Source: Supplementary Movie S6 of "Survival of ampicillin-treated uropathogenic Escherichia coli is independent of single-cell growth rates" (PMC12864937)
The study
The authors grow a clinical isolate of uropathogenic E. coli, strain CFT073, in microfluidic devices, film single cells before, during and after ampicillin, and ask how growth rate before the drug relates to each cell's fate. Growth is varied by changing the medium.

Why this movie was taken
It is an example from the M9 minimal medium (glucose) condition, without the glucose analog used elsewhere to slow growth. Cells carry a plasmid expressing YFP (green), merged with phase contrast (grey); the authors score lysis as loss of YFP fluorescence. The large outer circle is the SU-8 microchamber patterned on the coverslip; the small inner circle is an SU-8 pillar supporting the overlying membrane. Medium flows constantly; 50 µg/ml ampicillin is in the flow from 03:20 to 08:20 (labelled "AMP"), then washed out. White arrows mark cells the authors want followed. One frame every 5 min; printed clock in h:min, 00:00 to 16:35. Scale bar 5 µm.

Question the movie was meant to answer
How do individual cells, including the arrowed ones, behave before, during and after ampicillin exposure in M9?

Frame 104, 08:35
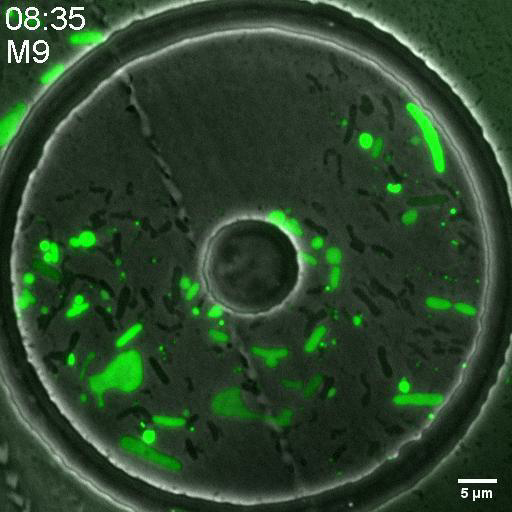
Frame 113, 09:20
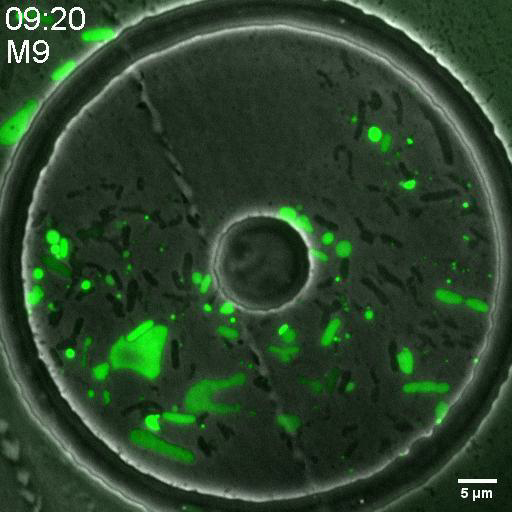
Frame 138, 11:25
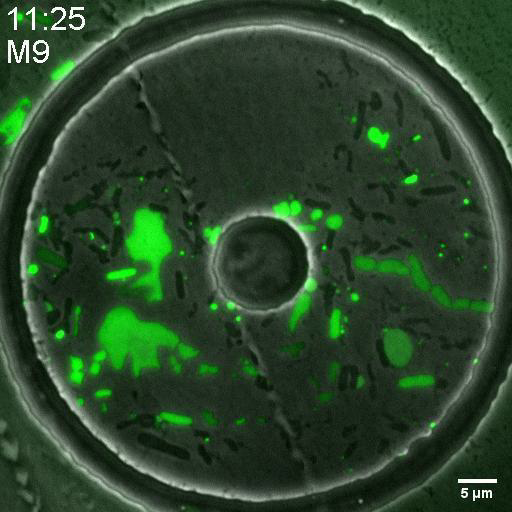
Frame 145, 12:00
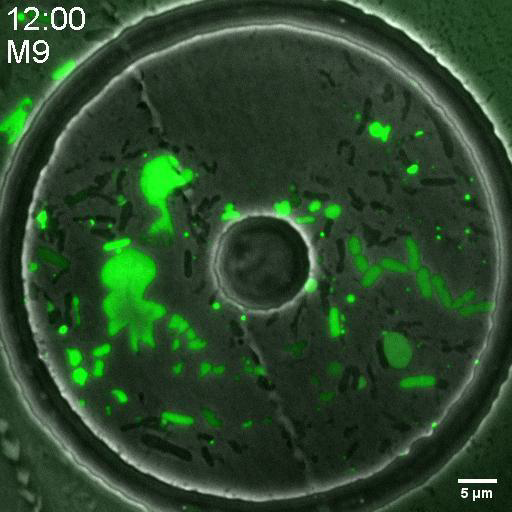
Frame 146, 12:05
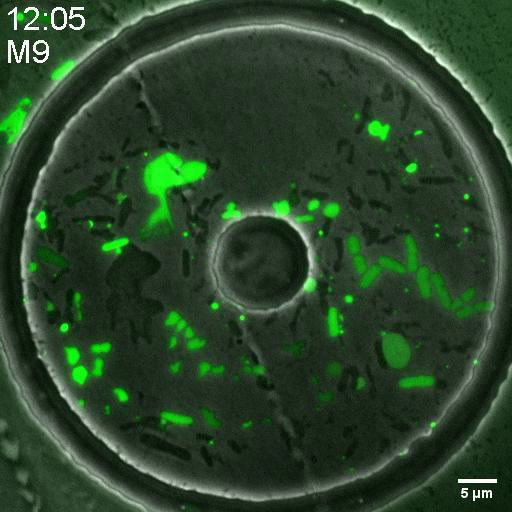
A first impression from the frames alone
Viable pieces appear to be torn from pinned trailing arms as the bodies are dragged. Frames show both bodies advancing many micrometres in one direction, with rounded leading lobes and narrow tails or several pointed trailing arms. Pieces separate from arms left behind (about 11:20-12:00) and then proliferate. This suggests that surface pinning plus flow performs the scission, so reproduction of wall-deficient survivors could be mechanical and depend on the device or tissue geometry. Excess-membrane scission, as known for L-forms, is the alternative.

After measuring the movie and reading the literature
Crawling ampicillin survivors leave behind pieces that regrow
After ampicillin, two giant misshapen E. coli travel across the chamber and leave behind pieces that grow and divide; liquid flow is an unlikely cause, but whether pulling or ordinary division cuts the pieces off is not settled.

The observation holds for 2 of 2 giant survivors in this chamber. After washout they travel with rounded fronts and pointed rear arms, the upper one about 19 um between frames 117 and 145, and both leave pieces behind. The upper one sheds a tail at frames 111-115, before the first reader's window. When the lower body lyses at frame 146, its pieces stay bright and divide; left-hand pieces double in area in about two hours.

The decisive tests, stopping flow, removing adhesion or marking septa, cannot be done here, so causes are inferred. Flow is unlikely. The cells lie in a 0.8-1 um gap under a cellulose membrane beneath the flow chip. The two bodies head 52, 49 and finally 26 degrees apart, and debris moves mostly near them; both are imperfect gauges, since the headings converge and debris sticks.

Pulling as the cutter is only partly answered. Of 11 separations seen by eye, 5 are from a body or arm and fit either traction or division, 5 are in pieces already detached, and 1 is ambiguous. I measured 4 of the detached splits: all 4 lose signal at the neck. In 3 of 4 the halves part slowly as the pieces grow; in the fourth they move 12.5 px apart in six frames, the upper half following the body's direction, and one neck among the 3 partly refills. So detached pieces can split without a body pulling on them, but not every case is clean.

Other movies cut against a single mechanism. In S7 one body's arm thins to a thread and snaps, and the body rounds up. That looks mechanical, yet its beads stay small to the end. S10 has large round bodies without regrowth in the chamber; S8, S1 and S2 regrow from rods.

My reading: shape-changed cells crawl, leave arms behind, and recovering septation makes most of the later cuts (about 50%), with traction a serious rival for cuts from the body. E. coli L-forms do regain FtsZ-dependent constriction when inhibitors are withdrawn, but no marker shows it here.

The source paper reports amoeboid fragmentation, regrowth of fragments and a possible device effect; Figs 1, 3 and 4 do not show the process. Crawling, left-behind parts and their regrowth are already described in an eLife paper with nearly the same device, drug and medium. What remains new is small: neck measurements in a clinical strain.

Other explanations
1) Flow plus pinning tears the arms (first reader): about 7%. For: rounded fronts, pointed rears, still rear pieces; both bodies head upward late. Against: membrane-covered device, differing headings, splits in detached pieces. No direct flow measurement.
2) Traction without flow (the body's own motion against adhered arms) makes most cuts: about 25%; about 45% for the five cuts from a body or arm. For: upper-tail neck fades as the body edge retreats; S7 thread snaps; one S6 pair pulled apart. Against: 3 of 4 measured detached splits have no link to a body and part slowly.
3) Passive pinching from excess membrane, as in L-forms: about 18%. For: published for L-forms; S7 beads. Against: cell-sized products that become rods.
4) Display or focus artefact: under 2%; pieces persist and grow.
5) Pushing by a neighbouring colony: under 5% in S6 before frame 146, where no colony touches either body. In S7 colonies are close, so not excluded there.

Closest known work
Nearest: PMC12074638 (eLife 2025; opened). Same: E. coli, ampicillin, M9, 0.8-um-deep chamber under cellulose membrane; L-form-like cells 'crawled around like amoeba cells ... detaching and leaving some parts of their cell bodies behind', and rods regrew from them (Videos 4, 8, 10; videos not viewed). Differs: K-12 strains, 200 ug/ml. Left as new here: only the neck and separation measurements in a clinical strain.
PMC11589767 (opened in part): ameba-like E. coli L-forms in a 0.7-um device switch to FtsZ-dependent constriction after inhibitors are removed; septal marker at constrictions. Differs: fosfomycin plus aztreonam, osmoprotective medium.
PMC7434903 (opened in part): B. subtilis L-forms; geometry and excess surface area drive division.
PMC5123018, PMC7991099 (abstract openings only): Listeria L-form pearling; E. coli L-form conversion and return.

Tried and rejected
Brightness-threshold counts merged touching pieces. A local-contrast count was noisy and failed on the walled lineage, so the 11 separations are by eye. Debris tracking cannot measure free flow because debris sticks. The lower-body mask merged with neighbours, so its area is not used. The touching left upper piece also loses neck signal (about 182 to 79) but was left out of the 4 because it touches the body. The claim in my first draft that later cuts need no pulling was narrowed: it holds for 3 of 4 measured splits.

